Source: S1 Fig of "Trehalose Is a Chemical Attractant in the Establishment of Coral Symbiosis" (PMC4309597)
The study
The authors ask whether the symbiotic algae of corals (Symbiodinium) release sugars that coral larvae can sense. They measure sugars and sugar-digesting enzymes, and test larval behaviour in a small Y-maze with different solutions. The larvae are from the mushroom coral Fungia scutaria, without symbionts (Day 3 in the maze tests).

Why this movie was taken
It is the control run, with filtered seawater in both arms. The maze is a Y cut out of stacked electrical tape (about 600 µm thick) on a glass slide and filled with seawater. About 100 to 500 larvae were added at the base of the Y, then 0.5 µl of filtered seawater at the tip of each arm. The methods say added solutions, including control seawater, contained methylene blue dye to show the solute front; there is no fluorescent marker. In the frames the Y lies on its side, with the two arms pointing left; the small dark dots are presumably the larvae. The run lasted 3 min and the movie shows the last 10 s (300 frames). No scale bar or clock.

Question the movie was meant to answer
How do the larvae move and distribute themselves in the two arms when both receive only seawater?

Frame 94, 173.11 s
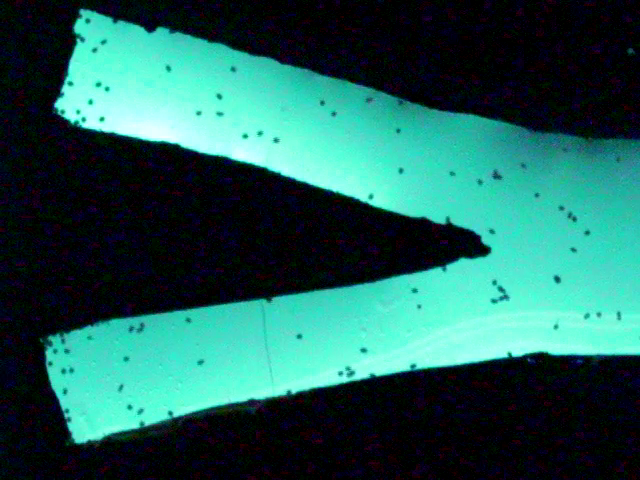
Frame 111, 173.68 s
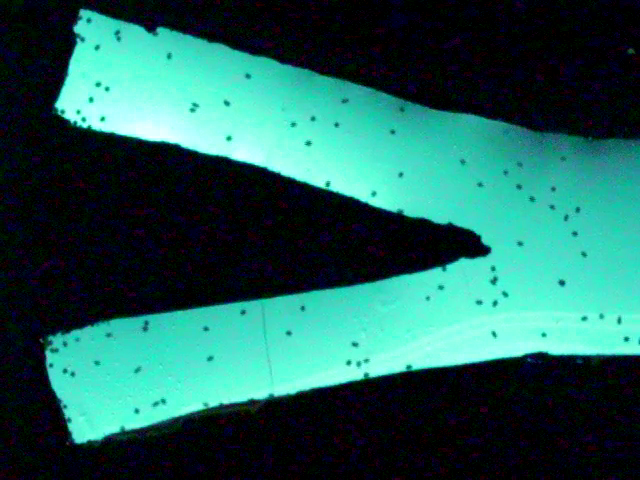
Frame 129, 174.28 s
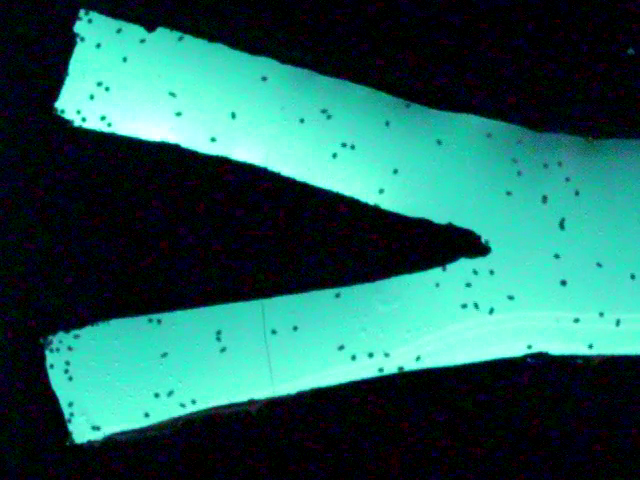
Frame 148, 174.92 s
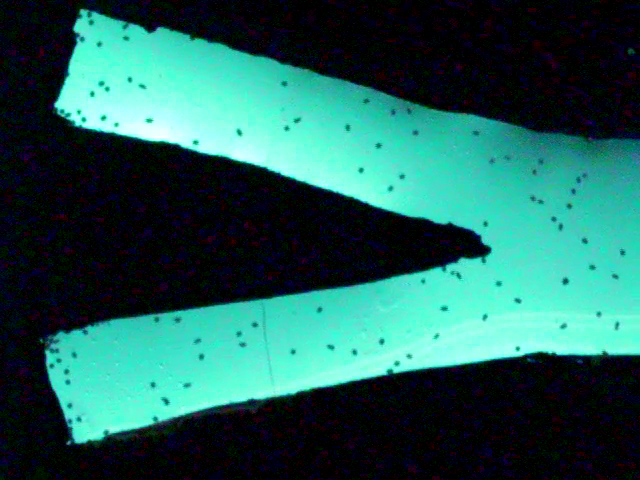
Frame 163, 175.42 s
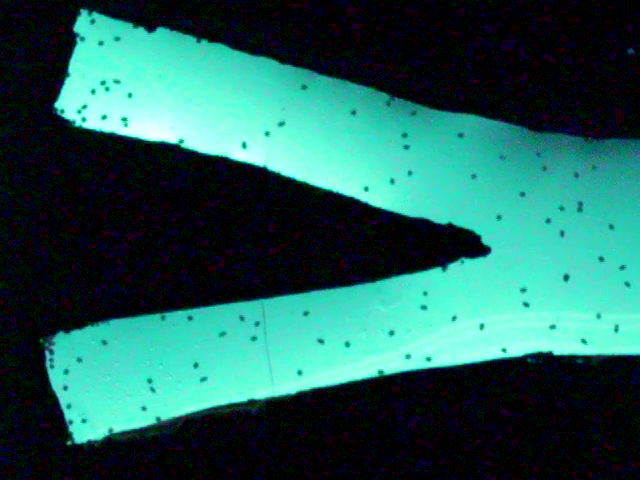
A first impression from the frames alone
One conspicuous dark body circles in place, and its laps get faster. Seen in frames: the largest, darkest body in the junction first creeps toward the arms and almost stops by about 172.5 s. It then travels round a loop roughly two body lengths across instead of leaving. It is at the same extreme of the loop at about 172.8, 176.9 and 178.8 s, and at the stem-side and outer extremes in between. The first lap therefore takes about 4 s and the next about 2 s, with a last partial lap at least as fast. The sense of rotation stays the same (counterclockwise as displayed) and the loop centre barely moves. The notes describe nearly straight swimming and never mention this animal. Established knowledge: ciliated swimmers can circle when near a surface or when their thrust is asymmetric. Inference: this may be a planula held near the glass or water surface, testing a surface, or with lopsided ciliary beat. Because its path speed rises while net travel stays near zero, it could be recovering propulsion without freeing itself. Such an animal looks 'arrested' in a position count although its cilia are driving it, which matters for reading slow larvae as sugar-arrested.

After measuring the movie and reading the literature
An outsized coral larva circles, gathering speed
In plain seawater one unusually large, dark larva-like body nearly stops, then drives itself round a loop little wider than itself, each lap faster than the last, while nine of ten neighbours pass on nearly straight paths; it is a single case, and its cause is untested.

One body in one movie does this, and why it circles cannot be tested here: there is no depth, no view of cilia and no second outsized animal.

What is seen is clear. The body was followed through all 300 frames. It creeps toward the arms, nearly stops around frames 57-71, then circles counterclockwise. The first lap takes 3.9 s, the second 2.0 s and the last half lap 0.67 s, with no backward step after frame 86. The loop is about 0.28 mm across by the maze dimensions, little more than a body length. Mean speed rises from 8 to about 20 px/s. Two corrections are needed: the first lap contains a near-pause, and the radius wanders between about 4.4 and 6.2 px.

It appears to be driving itself. From frame 150 the long axis lies within 30 degrees of the path in 121 of 142 frames. Earlier, in slow phases, the axis does not follow the path. Of ten neighbour passes, nine kept almost the same heading and one turned the opposite way; they passed round the loop centre in both senses. That speaks against an eddy, though the neighbours are swimmers and no passive tracer was available.

The animal is outsized. Re-measured with a local background, it is wider and denser than every one of 140 other tracks, with 2.4 times the median optical density. Whether it is a large planula, a fused pair or another organism is unknown. Fused coral larvae exist, but the two-fused ones described were mostly peanut-shaped.

The first reader's causes fare unevenly. Regaining propulsion without regaining travel is supported. A permanently lopsided beat is disfavoured, because the same body ran nearly straight at frames 25-50 and first turned clockwise, if only over 3-4 px. Surface contact remains open. The outline turns round in two slow phases and, more weakly, in one faster phase, which could be tilting or contraction. A mucus tether is a lesser rival.

It is rare here: 1 of 133 qualifying control tracks. The trehalose movie gives no clear repeat.

The paper's searched passages do not mention it, and describe control larvae as swimming constantly with no clear pattern. Fig. 2 plots only arm counts; Figs 1 and 3 are chemistry. The nearest known work is the 'swirl' mode of Nematostella planulae, with small loops in Acropora and rotation on the spot in Lophelia. What remains new is one timed example in an outsized individual: a new case of a known kind, of modest interest.

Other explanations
(1) Held tilted near glass or water surface so that axial spin becomes circling: fits the one-way tight loop and round phases; depth untested; about 40%, overlapping the best account. (2) Tethered by mucus: fits the nearly fixed centre; no thread visible; the radius changes 4.4-6.2 px and the centre shifts 3 px; about 15%. (3) Eddy: 9 of 10 neighbour passes within 45 px after f86 changed heading by only -13 to +18 deg, including three slow ones at 9-14 px/s; the tenth turned -122 deg, opposite to the loop; winding about the loop centre was positive in 4 and negative in 6. These are swimmers, not passive tracers; no drifting tracer was available. About 4%. (4) Permanent asymmetry of an outsized or fused larva: about 20%; size is shown, fusion is not. (5) Another organism: about 10%; size and darkness are not diagnostic. (6) Track swap or joined pair of separate larvae: single compact outline throughout; under 3%. (7) Duplicate frames: only frames 1-2; under 1%.

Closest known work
Nearest: PMC13499137 (opened): Nematostella planulae switch between straight, turn, pause and locally confined 'swirl' (22-23% in late planulae), and individuals switch between stationary and swimming. Same: confined swimming in an anthozoan planula. Left as new: only a timed single example in (presumably) a Fungia planula, with same-sense accelerating laps, in an outsized individual. PMC13245902 (opened): Acropora larvae round up and spin on their own axis in the dark ('small loops'), then swim off in light; ours travels round its loop, no light change known. PMC4100773 (opened): Lophelia planulae swim in a spiral; some rotate on one spot or glide on the bottom; no laps timed in the passages read. PMC4392822 (opened): 174 of 500 Platygyra larvae were conjoined; two-fused ones mostly peanut-shaped, unlike this compact body; no circling in the passages read. PMC3794946 (opened): ciliates trapped at the water-air interface, and bacteria circling near surfaces cited as known.

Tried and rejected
First detector gave no output, replaced in a check. Possible contamination of that background by this slow body was checked: background along the path is 0.984-1.001 of local, and size and shape were re-measured with a local ring; the size result held. Withdrawn from the first draft: 'roughly fixed loop radius', since it varies, and a single end-on tilt at f57, since round phases recur and contraction is possible. No common handedness: 40.5% counterclockwise of 158 control tracks, 55.8% of 104 in trehalose. Other high-turn tracks were jitter, wiggles, one small slow loop near the upper arm tip (main, x88 y23, about 3 px/s) or crowd mergers. The other large tracked outline (area 72, f1-84) is a merger of several larvae. The body is in the junction, not in a counted arm, so it has no effect on the sugar-arrest counts here (inference).

